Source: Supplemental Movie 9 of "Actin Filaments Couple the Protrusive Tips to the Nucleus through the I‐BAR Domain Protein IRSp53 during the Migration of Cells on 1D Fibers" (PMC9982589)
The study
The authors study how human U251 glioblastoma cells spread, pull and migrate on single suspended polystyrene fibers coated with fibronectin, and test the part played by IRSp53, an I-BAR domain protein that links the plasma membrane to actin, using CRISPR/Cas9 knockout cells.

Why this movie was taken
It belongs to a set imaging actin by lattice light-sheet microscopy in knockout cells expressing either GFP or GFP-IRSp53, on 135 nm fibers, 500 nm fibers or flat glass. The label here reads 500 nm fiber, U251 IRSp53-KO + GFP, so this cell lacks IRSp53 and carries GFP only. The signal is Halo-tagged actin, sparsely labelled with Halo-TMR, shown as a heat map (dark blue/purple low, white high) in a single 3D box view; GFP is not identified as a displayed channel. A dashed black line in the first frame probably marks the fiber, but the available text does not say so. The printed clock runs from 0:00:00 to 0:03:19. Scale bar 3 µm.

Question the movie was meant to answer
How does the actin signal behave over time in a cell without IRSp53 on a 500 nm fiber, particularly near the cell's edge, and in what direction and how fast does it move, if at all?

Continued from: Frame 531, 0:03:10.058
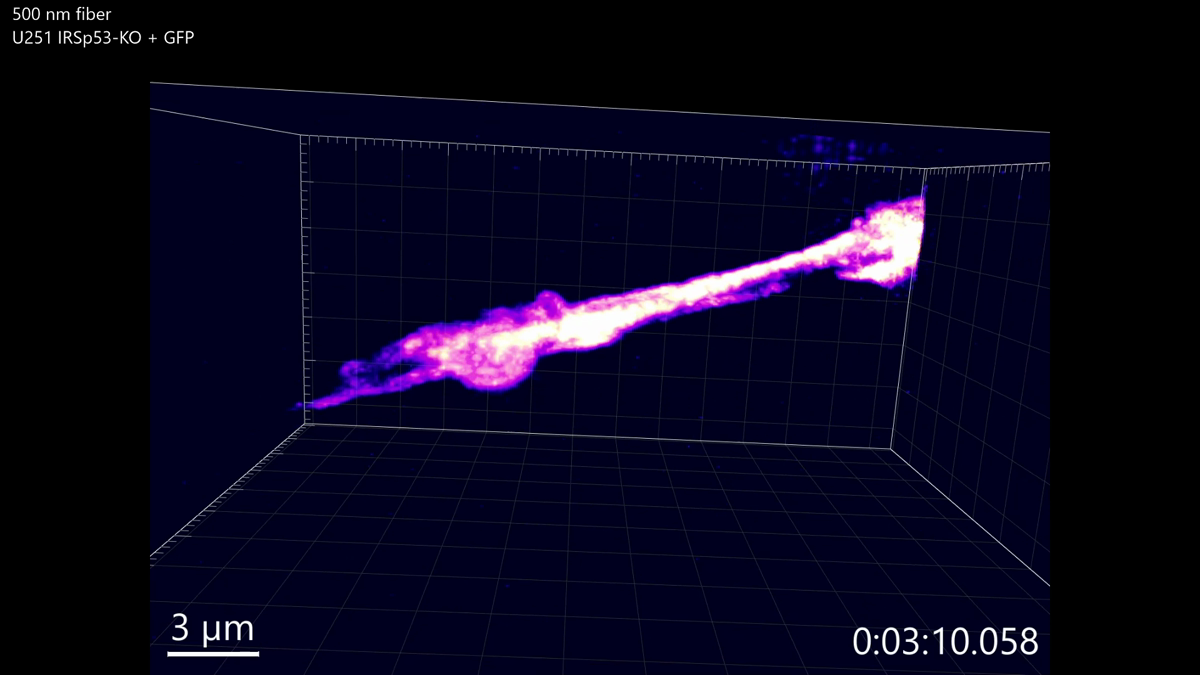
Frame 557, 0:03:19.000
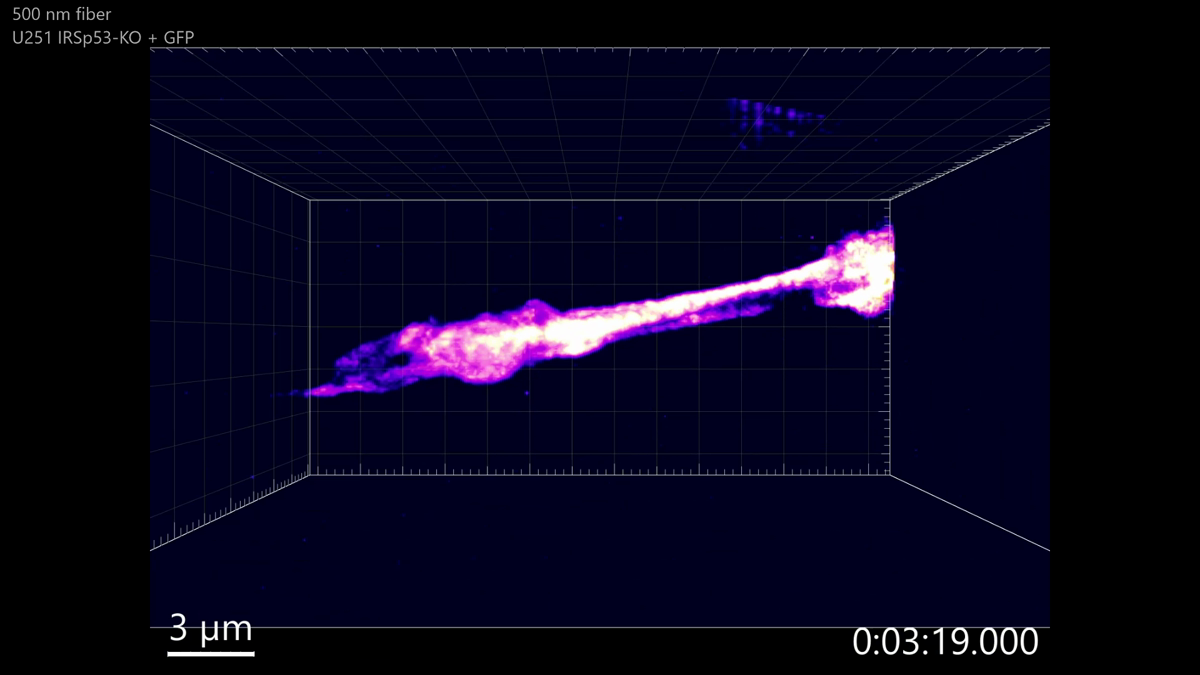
The knockout cell ends the recording still gripping the fiber, with no advance or retraction of the protrusion as a whole. Seen from the same angle as at the start, the bright tip process reaches about half a micrometre farther along the fiber, with fainter signal beyond it, so a modest local extension or filling of a thin process is likely. Behind that tip, faint, lacy Halo-actin again spreads across the pocket between the two strands, supporting a thin, unevenly filled sheet with reinforced rims. Local filament turnover may contribute, but the turning view alone could expose this mesh.

The dome and the corner bulge lower together, gradually, and keep their places about 5.5-6 and 8.5-9 µm behind the end of the process. Rotation explains this better than simultaneous retraction and makes the bulge more likely a fold than I allowed. The dome stands within about 0.3 µm of its place at 1:36, when 1 µm/min would have carried it about 1.7 µm.

Over the whole movie, edge actin persists and remodels without IRSp53, but I can trace no coherent flow or assign it a speed. Patches fade too soon to follow and standing structures can hide flow through them. IRSp53's contribution needs the rescued cell for comparison.

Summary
The glioblastoma cell grips a suspended fiber with a protrusion built around dense axial actin. In other cells, actin assembly and myosin II drive edge actin rearward, and adhesions turn that flow into traction. IRSp53 normally helps link curved membrane to actin assembly.

Without it, the cell still remodelled actin at its edge. A marginal peak lost its outline by 0:22, partly through the turning view. A rounded dome came into profile between about 0:36 and 1:11; because the view was rolling around the fiber, when and how fast it grew cannot be read. It then stayed about 4.5-5 µm behind the main front. By 1:36 the tip resembled a thin sheet with actin-rich rims. Faint Halo-actin lay about half a micrometre ahead of the tip from the first frame, and strengthened into a thin process from about 2:09.

The first and last frames share one view, so rotation cannot explain their differences. The initially smooth flank now bulges by about half a micrometre where the dome stands, the front is split and lacier, and the bright tip reaches roughly 0.5 µm farther. Modest local extension or filling of a thin process is likely, though not advance of the whole cell.

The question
This movie answers partly. Actin persists and remodels near the edge without IRSp53 (0:22, 1:36, 2:16), but I could trace no coherent flow, so I assign no direction or speed. The dome kept its place within about 0.3 µm from 1:36 to 3:19, when 1 µm/min would have moved it about 1.7 µm. Between the matched frames, a marginal peak lies about 0.7 µm tipward of the first, though it may be a different structure. Standing structures do not exclude flow through them, and lamellum-like flow elsewhere can be as slow as 0.05 µm/min [PMC2535565], below what could be seen. The turning view, saturation and short-lived patches limit tracking.

In companion movies, the GFP-IRSp53 cell on a 500 nm fiber carries spikes several micrometres long near its tip that change over 1.5 minutes, while the knockout cells on 500 and 135 nm fibers lack such long spikes. That fits IRSp53 promoting spike-like protrusions, but with one cell per condition it is only suggestive, and says nothing of flow speed.

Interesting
1. The dome outlasts a typical bleb, standing for about 2.5 minutes from 0:51 to the end. It may be a stable ruffle or a slow bleb poorly anchored to its cortex. Persistence is fairly certain, identity is not. Imaging membrane with actin from a fixed view, then inhibiting Arp2/3 or myosin II, would separate these.

2. The tip process lies nearly in line with the fiber and one sheet rim, and its faint signal is there from the start while its actin content fluctuates. Fiber-guided bundling could stabilize it without IRSp53; the faintest part could also be label on the fiber. I am moderately sure of the process, less of the mechanism. Labelling fiber, membrane, fascin and paxillin from a fixed view would test this.

3. The small bulge near the neck's wide end is absent in the matched last frame, while the faint strand beside the neck remains. The bulge may be a retracted bleb, and the strand a secondary bundle or sheet rim. The loss is fairly certain, both identities are guesses. Membrane imaging with photobleaching of strand actin would reveal bulge retraction and strand turnover.

